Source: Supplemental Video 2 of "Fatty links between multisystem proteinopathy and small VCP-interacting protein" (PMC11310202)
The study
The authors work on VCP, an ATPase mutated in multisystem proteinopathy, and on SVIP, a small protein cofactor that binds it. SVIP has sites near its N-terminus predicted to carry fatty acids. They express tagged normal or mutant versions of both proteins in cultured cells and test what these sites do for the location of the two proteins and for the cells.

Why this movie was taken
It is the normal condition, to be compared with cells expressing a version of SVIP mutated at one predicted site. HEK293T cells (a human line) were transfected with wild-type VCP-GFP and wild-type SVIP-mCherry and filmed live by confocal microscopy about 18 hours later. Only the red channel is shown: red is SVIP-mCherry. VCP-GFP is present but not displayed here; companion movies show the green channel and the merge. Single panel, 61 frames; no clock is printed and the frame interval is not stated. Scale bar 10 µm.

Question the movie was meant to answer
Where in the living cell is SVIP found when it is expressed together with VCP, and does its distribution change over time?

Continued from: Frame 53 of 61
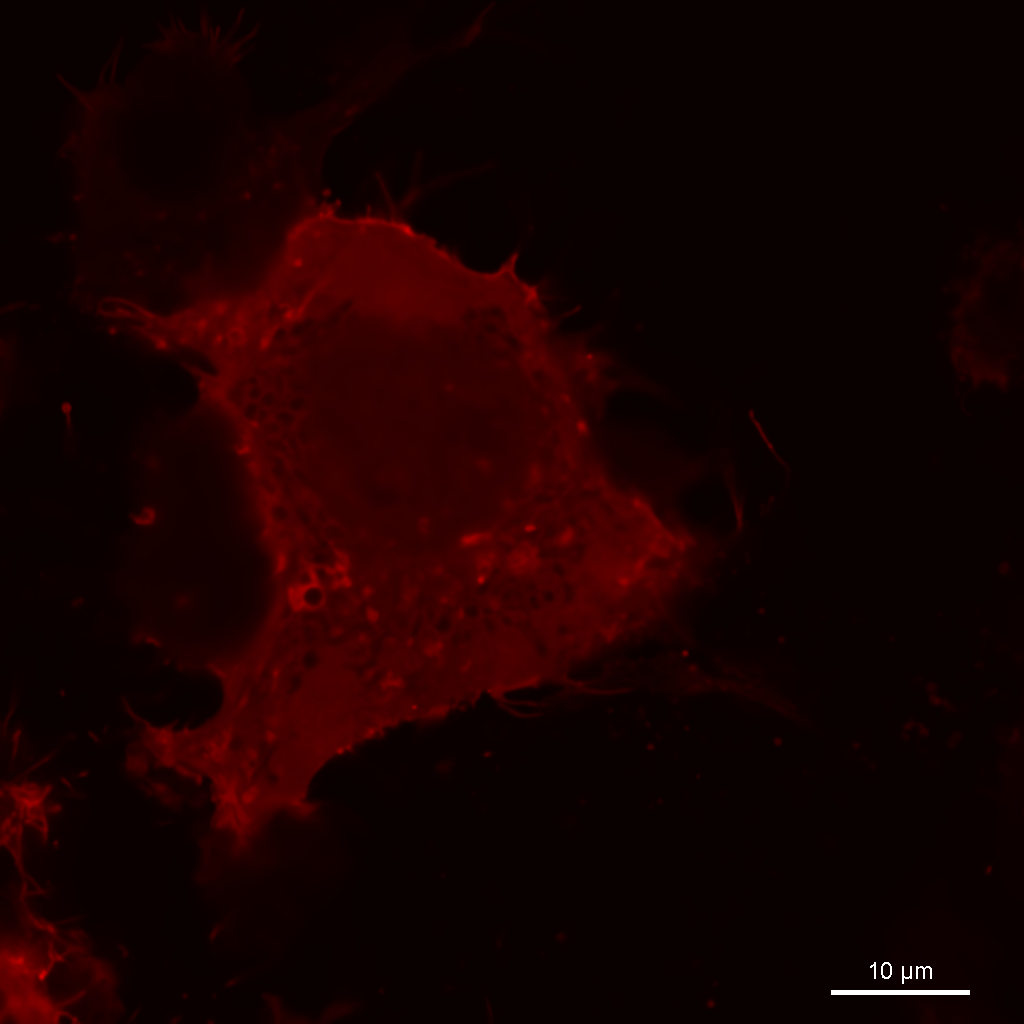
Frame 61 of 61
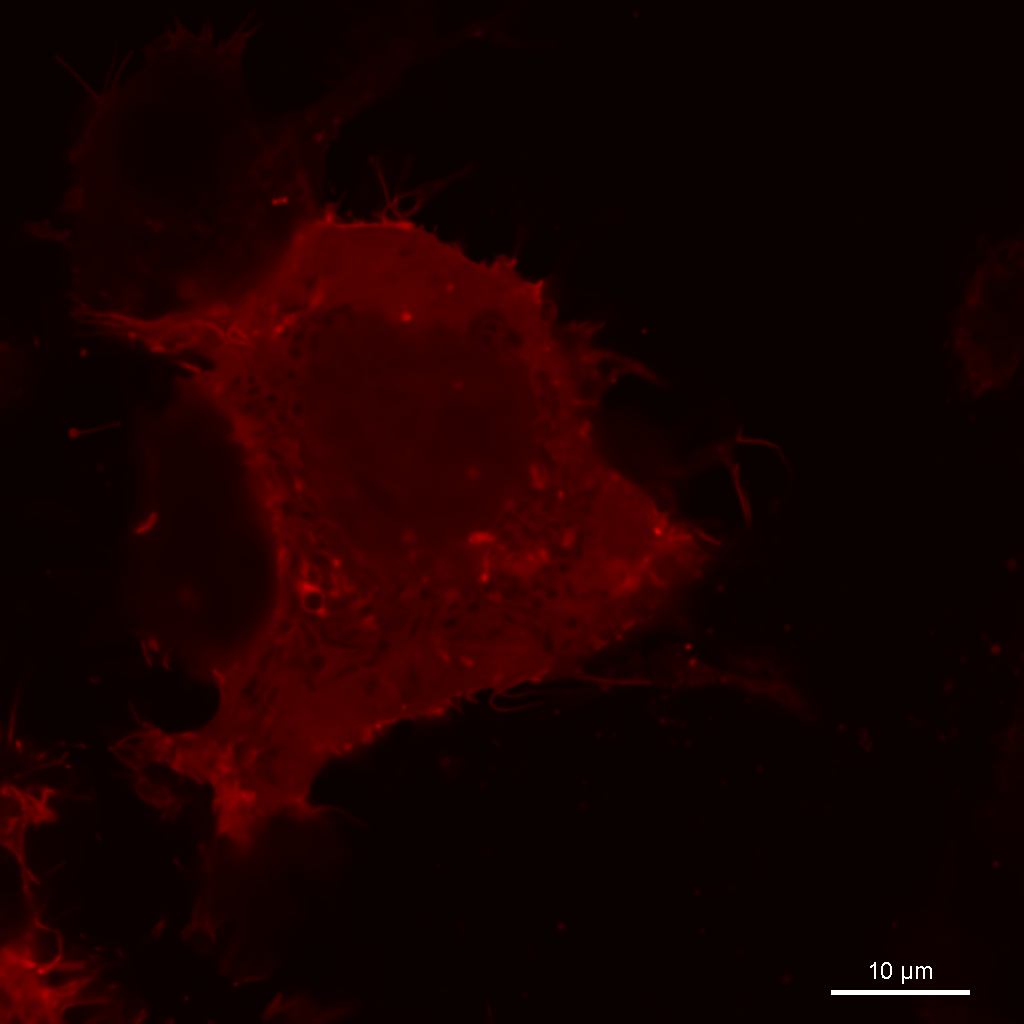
SVIP stays on individual vesicles while the groups around them thin out. At the lower end of the concave edge, the inward ring group is reduced to faint remnants by frames 56 to 57. The adjoining vesicle keeps its dark lumen and its SVIP rim to the end. A smaller, dimmer ring stands against it at frames 58 to 61, and SVIP brightens into a cap where the two meet, either a contact site or a small vesicle held between them.

A new SVIP spot appears at the upper nuclear margin at frame 55 and holds there, likely a vesicle that moved into the section and docked or stalled. Below the nucleus, a thin SVIP-bearing strand joins the elongated body at the nuclear margin to a small spot from about frame 58, probably a membrane tubule. In the upper-left protrusion the ring persists but flattens among fine strands. SVIP also gathers in bright patches and fine folds at the withdrawn right-hand corner.

Across the movie, the SVIP signal on bright vesicles falls by more than half, while the cytosol and cell edge change by only about 2% and the nucleus falls by about a tenth. Bleaching alone would not be so selective. Because the surviving vesicle keeps its SVIP and the cell has reshaped, vesicles leaving the section are the likelier main cause, but net loss of SVIP from membranes is not excluded.

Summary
SVIP, a small cofactor of the ATPase VCP, occupies membranes and cytosol together in this HEK293T cell. Its N-terminal lipids probably hold the membrane pool, though this movie does not test that. From frame 1, SVIP-mCherry lines the cell edge and fine protrusions, coats selected ring-shaped vesicles near the nucleus and fills the cytosol more than the nucleus.

The vesicles keep regrouping. The cluster beside the nucleus stretches by frame 9, compacts by 15 to 16 and loosens from about 20. The large ring below the nucleus stays open until it fades at 43 to 46. At the lower concave edge, rings open at 3 to 7 and again from 14; two neighbours are clear from 36 to 38, and one survives to 61 with a smaller ring against it. Motor transport, tethering and movement through the section could all contribute; fusion is not shown. Meanwhile the right-hand corner withdraws by about 3 µm and new surface processes spread from about 49.

The SVIP signal on bright vesicles falls by more than half, with the steepest loss at about 49 to 55, while cytosol and cell edge stay within about 2%.

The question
Mostly answered. With VCP co-expressed, SVIP is at the plasma membrane, on the rims of a subset of perinuclear and peripheral vesicles, and in the cytosol, with less in the nucleus (frames 1, 16, 32, 48, 61). These locations persist, but the amounts do not all hold. The signal on bright vesicles falls from about 4% to under 2% of the cell's total, a drop too large for bleaching, since the whole cell dims by only about 7%. VCP on vesicles falls alongside in the companion channel, and one vesicle keeps its SVIP rim to the end. An SVIP-poor cytoplasmic pocket also fills in, so the slice through the cell has changed. Vesicles leaving the section are therefore the likelier cause, but release of SVIP from membranes remains possible and would be too small to brighten the cytosol visibly.

The companion VCP channel shows VCP on the same vesicle rims. In the companion movie of SVIP mutated at the myristoylation site (G2A), SVIP is diffuse and large vacuoles lack bright rims, which fits a need for that site. One well-expressing cell here, no organelle marker and an unknown frame interval limit the answer.

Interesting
1. SVIP coats some vesicles, whereas many dark compartments lack a bright rim (frames 32, 48, 61). Many are oval to worm-like and exclude VCP too, so they are probably mitochondria, with SVIP recognising a particular membrane identity. Confidence is moderate, because thin rims can be missed. Live imaging with MitoTracker, LAMP1, Rab5, Rab7 and lipid droplet markers, at low SVIP expression, would test this.

2. SVIP is uneven around single vesicles and brightest where vesicles touch: the lower ring beside its neighbour at 43 to 48, and the cap between two rings at 58 to 61. This could mark a contact site, a membrane domain or small vesicles held between. Confidence is low to moderate. Fast z-stacks at super-resolution, and photobleaching half a rim, would distinguish them.

3. The nucleus holds about 65% of the surrounding cytosolic SVIP signal in every frame measured, with darker, nucleolus-like spots early on. VCP-GFP in the same section is only 7 to 15%, so out-of-focus cytosol cannot explain it. SVIP-mCherry is small enough to diffuse through nuclear pores, and much nuclear SVIP is therefore probably not bound to VCP, but cleaved mCherry could contribute. Confidence is high for the signal, low for its function. Blotting for cleavage, fractionating endogenous SVIP and photobleaching the nucleus would test this.

